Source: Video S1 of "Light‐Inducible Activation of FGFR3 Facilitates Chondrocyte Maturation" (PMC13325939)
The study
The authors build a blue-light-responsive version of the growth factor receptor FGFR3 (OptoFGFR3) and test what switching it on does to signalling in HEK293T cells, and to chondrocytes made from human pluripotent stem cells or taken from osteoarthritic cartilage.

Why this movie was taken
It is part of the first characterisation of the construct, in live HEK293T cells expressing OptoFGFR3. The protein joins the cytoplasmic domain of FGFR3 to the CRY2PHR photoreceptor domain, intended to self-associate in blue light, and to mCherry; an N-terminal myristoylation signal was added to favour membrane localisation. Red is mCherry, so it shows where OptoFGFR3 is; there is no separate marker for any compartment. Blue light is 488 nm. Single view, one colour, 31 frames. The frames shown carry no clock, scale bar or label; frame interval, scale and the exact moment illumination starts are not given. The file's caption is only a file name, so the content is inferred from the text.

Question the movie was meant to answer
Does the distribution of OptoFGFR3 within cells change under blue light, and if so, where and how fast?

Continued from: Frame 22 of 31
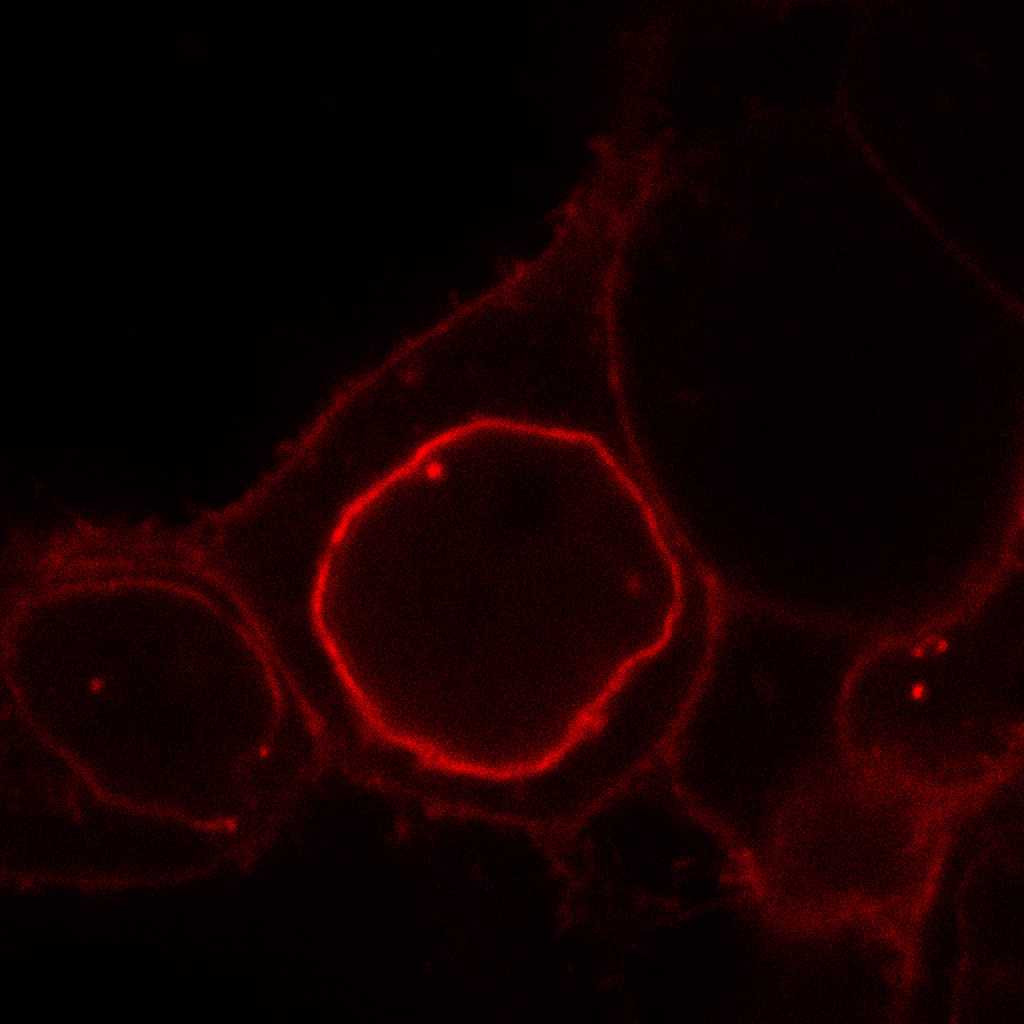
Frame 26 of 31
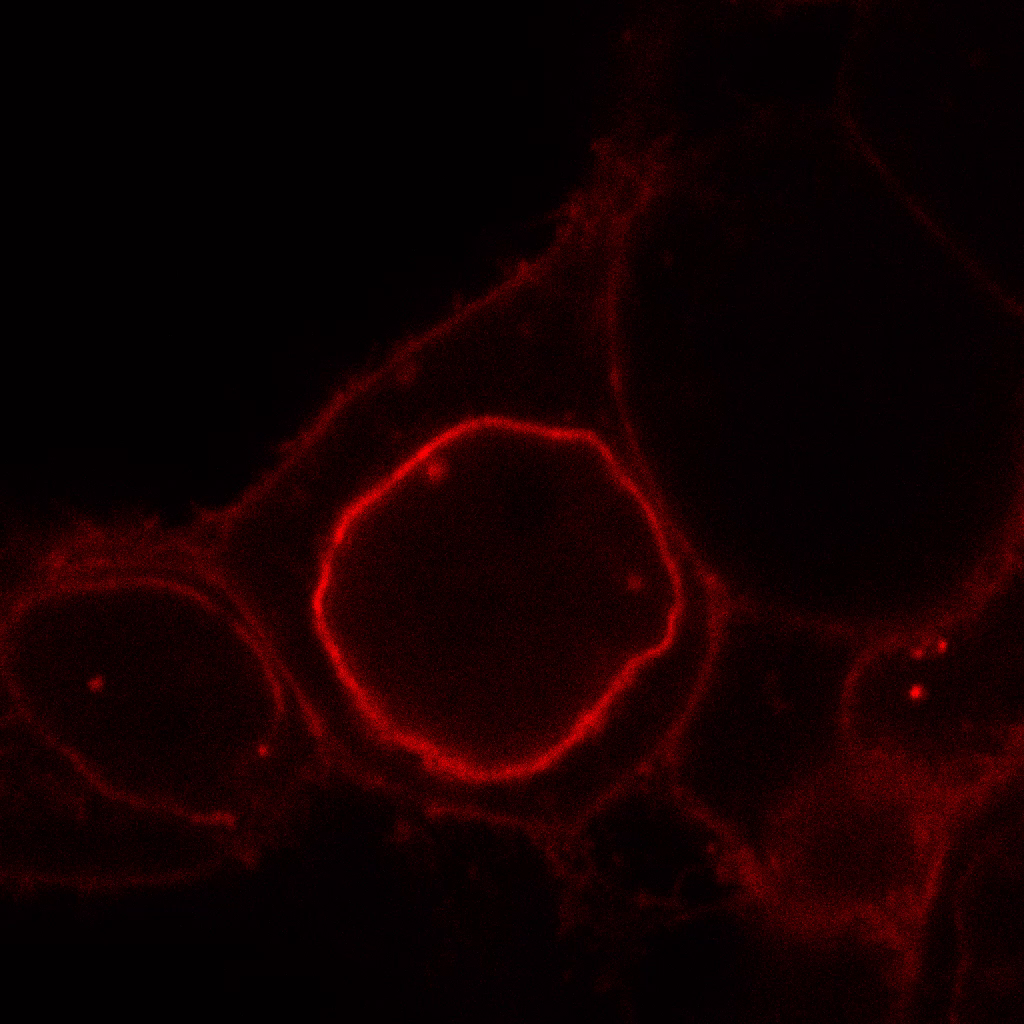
OptoFGFR3 remains at its plateau: protein lines the nuclear envelopes of the central cell and left neighbour without visibly refilling the nucleoplasm. The central envelope dims slightly and no other pool rises clearly, so slow bleaching or a small focus change explains this better than release. The plasma membrane gains nothing more, and its earlier small rise continues to fade.

The two spots in the central nucleus diverge. The original one loses about half of its contrast over several frames and looks softer, while the second stays faint but becomes slightly clearer. Bleaching or light-driven recruitment throughout the nucleus should push both the same way, so small independent movements through the focal plane, or a slight nuclear tilt, are more likely. Partial dispersal of the original assembly is possible. Because both lie close to the envelope, they could also be inward membrane folds seen end-on rather than free protein clusters.

The right neighbour's former ring is now mainly separate dots, still in place just inside the envelope, consistent with a membrane-bound body that keeps changing shape or tilt.

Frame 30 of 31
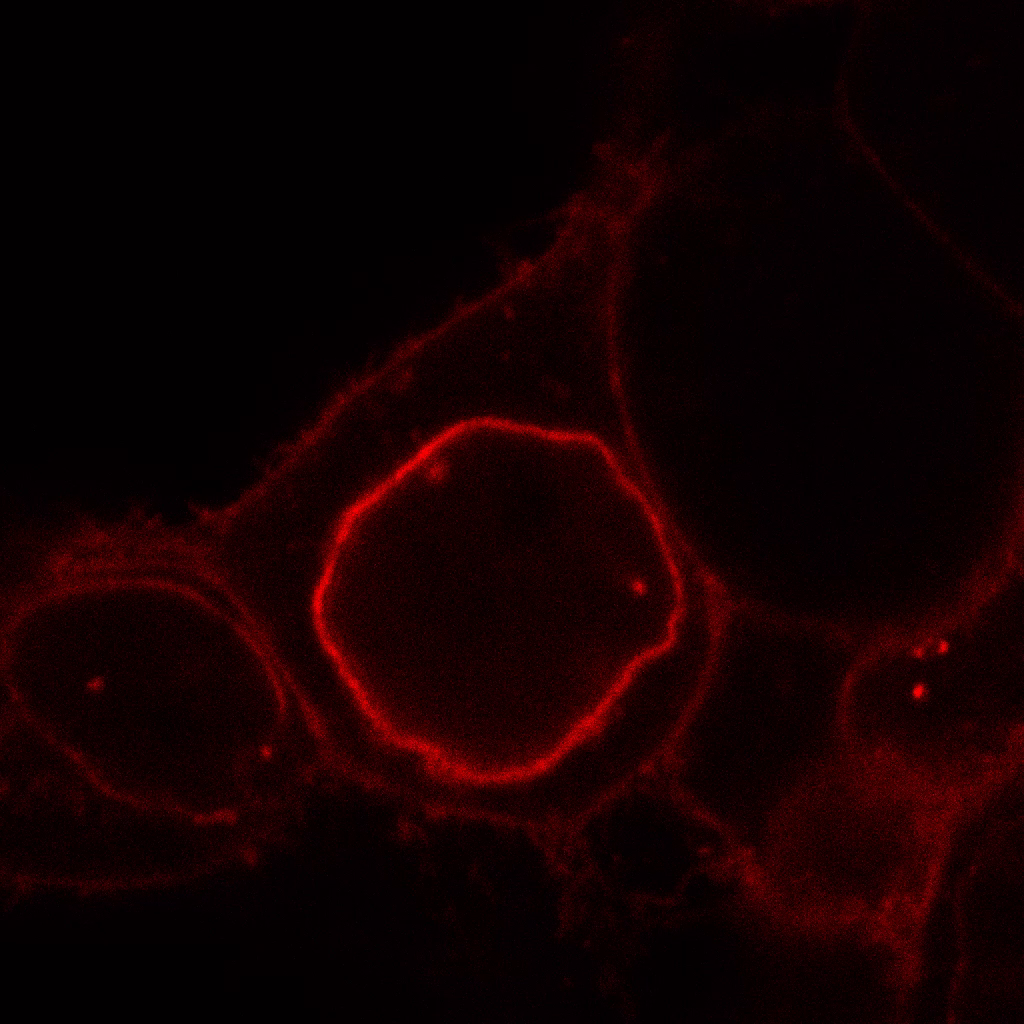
OptoFGFR3 ends this stretch still held at the nuclear envelope. In the central cell and left neighbour the rim stays continuous and the nucleoplasm does not refill. The plasma membrane gains nothing new; after slow fading it is back near its starting level, but it still stands out more because the cytoplasm inside it is dimmer. Over the recorded period the relocation has therefore been fast, then sustained, and strongest in nuclei. Without a dark recovery period or a light-insensitive control, its reversibility and its dependence on CRY2PHR remain untested.

The second spot in the central nucleus sharpens progressively and shifts slightly toward the nearby envelope, while the original stays soft and somewhat dimmer. Having risen, faded and risen again, the second spot is more likely a small body or envelope fold moving through focus than a cluster growing steadily, although renewed recruitment cannot be excluded.

Two of the right neighbour's dots are partly rejoined by a faint arc, so their separation was not lasting, as expected for a membrane-bound body changing shape or tilt. Whether the envelope-bound kinase signals is beyond what mCherry can show.

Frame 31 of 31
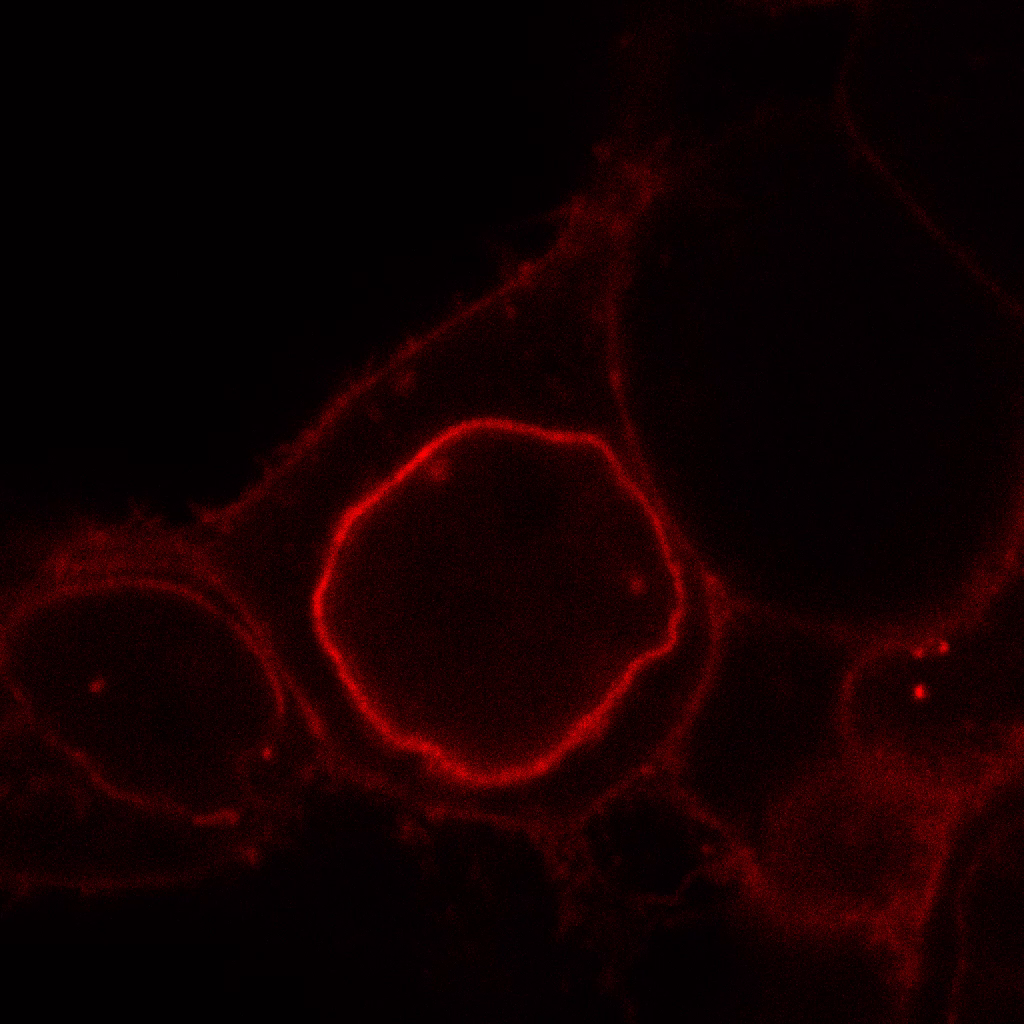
OptoFGFR3 finishes the movie with its nuclear distribution unchanged: the envelopes of the central cell and left neighbour stay continuously lined, and neither nucleoplasm visibly refills. Association and membrane binding therefore still outweigh release, though static binding would look the same.

The one clear change is that the second spot in the central nucleus, which had been sharpening, loses more than half of its contrast and turns diffuse within a single frame. The original spot and the central envelope also dim slightly in that frame, and no nearby pool gains protein. A small focus shift, or movement of a small body or envelope fold, explains this better than dispersal and weakens the remaining case for renewed recruitment there. In the right neighbour, the arc joining two dots persists, as expected for a membrane-bound body whose outline shifts with tilt.

So the movie's answer is a rapid, sustained move from the soluble pools to membranes, strongest from nucleoplasm to nuclear envelope and much weaker at the plasma membrane. Light-driven CRY2PHR association is the probable cause, but the movie itself does not test it.

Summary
OptoFGFR3 couples the FGFR3 kinase domain to a lipid anchor and to CRY2PHR, so blue light, rather than FGF, should bring kinases together. In frames 1–5 the protein lines the plasma membrane, but much of it fills the probable nucleus of the central HEK293T cell, so membrane targeting is incomplete. The nucleoplasm starts to dim slightly at frame 6. At frame 7 it drops by about a quarter in one frame while the nuclear envelope brightens by about 30% all the way round. Depletion continues with shrinking steps, reaches about half by frame 10, nears completion by frame 14, and holds to frame 31. The left and right neighbours respond in the same frame, and a very dim cell also develops an envelope-like line. The plasma membrane gains too, by roughly 8–18% over frames 8–14, as the cytoplasm loses about a quarter.

Light-induced oligomers carrying several myristoyl groups probably bind membrane more firmly than single molecules, trapping each soluble pool at its nearest membrane. Few new foci form, though existing nuclear spots brighten, and cytoplasmic spots move like vesicles. Late dimming is probably mainly bleaching. Times are frame numbers only, as the interval is unknown.

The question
Largely answered. OptoFGFR3 does redistribute, mainly from nucleoplasm to nuclear envelope and, more weakly, from cytoplasm to plasma membrane. A faint nuclear loss appears at frame 6 and the clear change at frame 7; frames 7–14 show depletion, with a decay constant of about two frames in the central nucleus and three in the left one, and frames 18–31 show that it lasts. The rise at membranes during soluble loss cannot be bleaching alone, and the steady nuclear outline argues against refocusing.

Dependence on blue light is inferred, because illumination onset is unmarked and there is no dark or light-insensitive control. Speed in seconds is unavailable. The compartments are identified by shape, reversibility is untested, and mCherry cannot show whether the relocated kinase signals.

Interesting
1. The nuclear pool moves to the envelope instead of forming many foci. In other cells mCherry-CRY2PHR forms few visible clusters [PMC5482817], and helices that bind ER and Golgi membranes bind the inner nuclear membrane when sent into the nucleus [PMC13530154]. Avidity for that membrane is therefore plausible, but binding to an envelope protein is possible (moderate confidence). Compare non-myristoylated (G2A) and light-insensitive CRY2 mutants alongside a lamin marker.

2. The plasma membrane gains far less than the nuclear envelope. The gain is small but appears in every stretch of membrane measured (fairly sure); the smaller cytoplasmic pool, and a membrane already loaded with protein, probably limit it (less sure). This may matter for signalling: in a related light-controlled FGFR1, the membrane form raised ERK activity but the nuclear form gave no signalling change [PMC6468866]. Add a nuclear export signal, then measure membrane recruitment and ERK activity in nucleus and cytoplasm.

3. The right neighbour keeps a diffuse patch to frame 31 that fades gradually, with no step at frame 7, while the area inside its envelope darkens abruptly. This could be membrane cut at a grazing angle, or a pool that does not respond (low confidence). Z-stacks with membrane and nuclear markers, plus photobleaching recovery, would distinguish them.

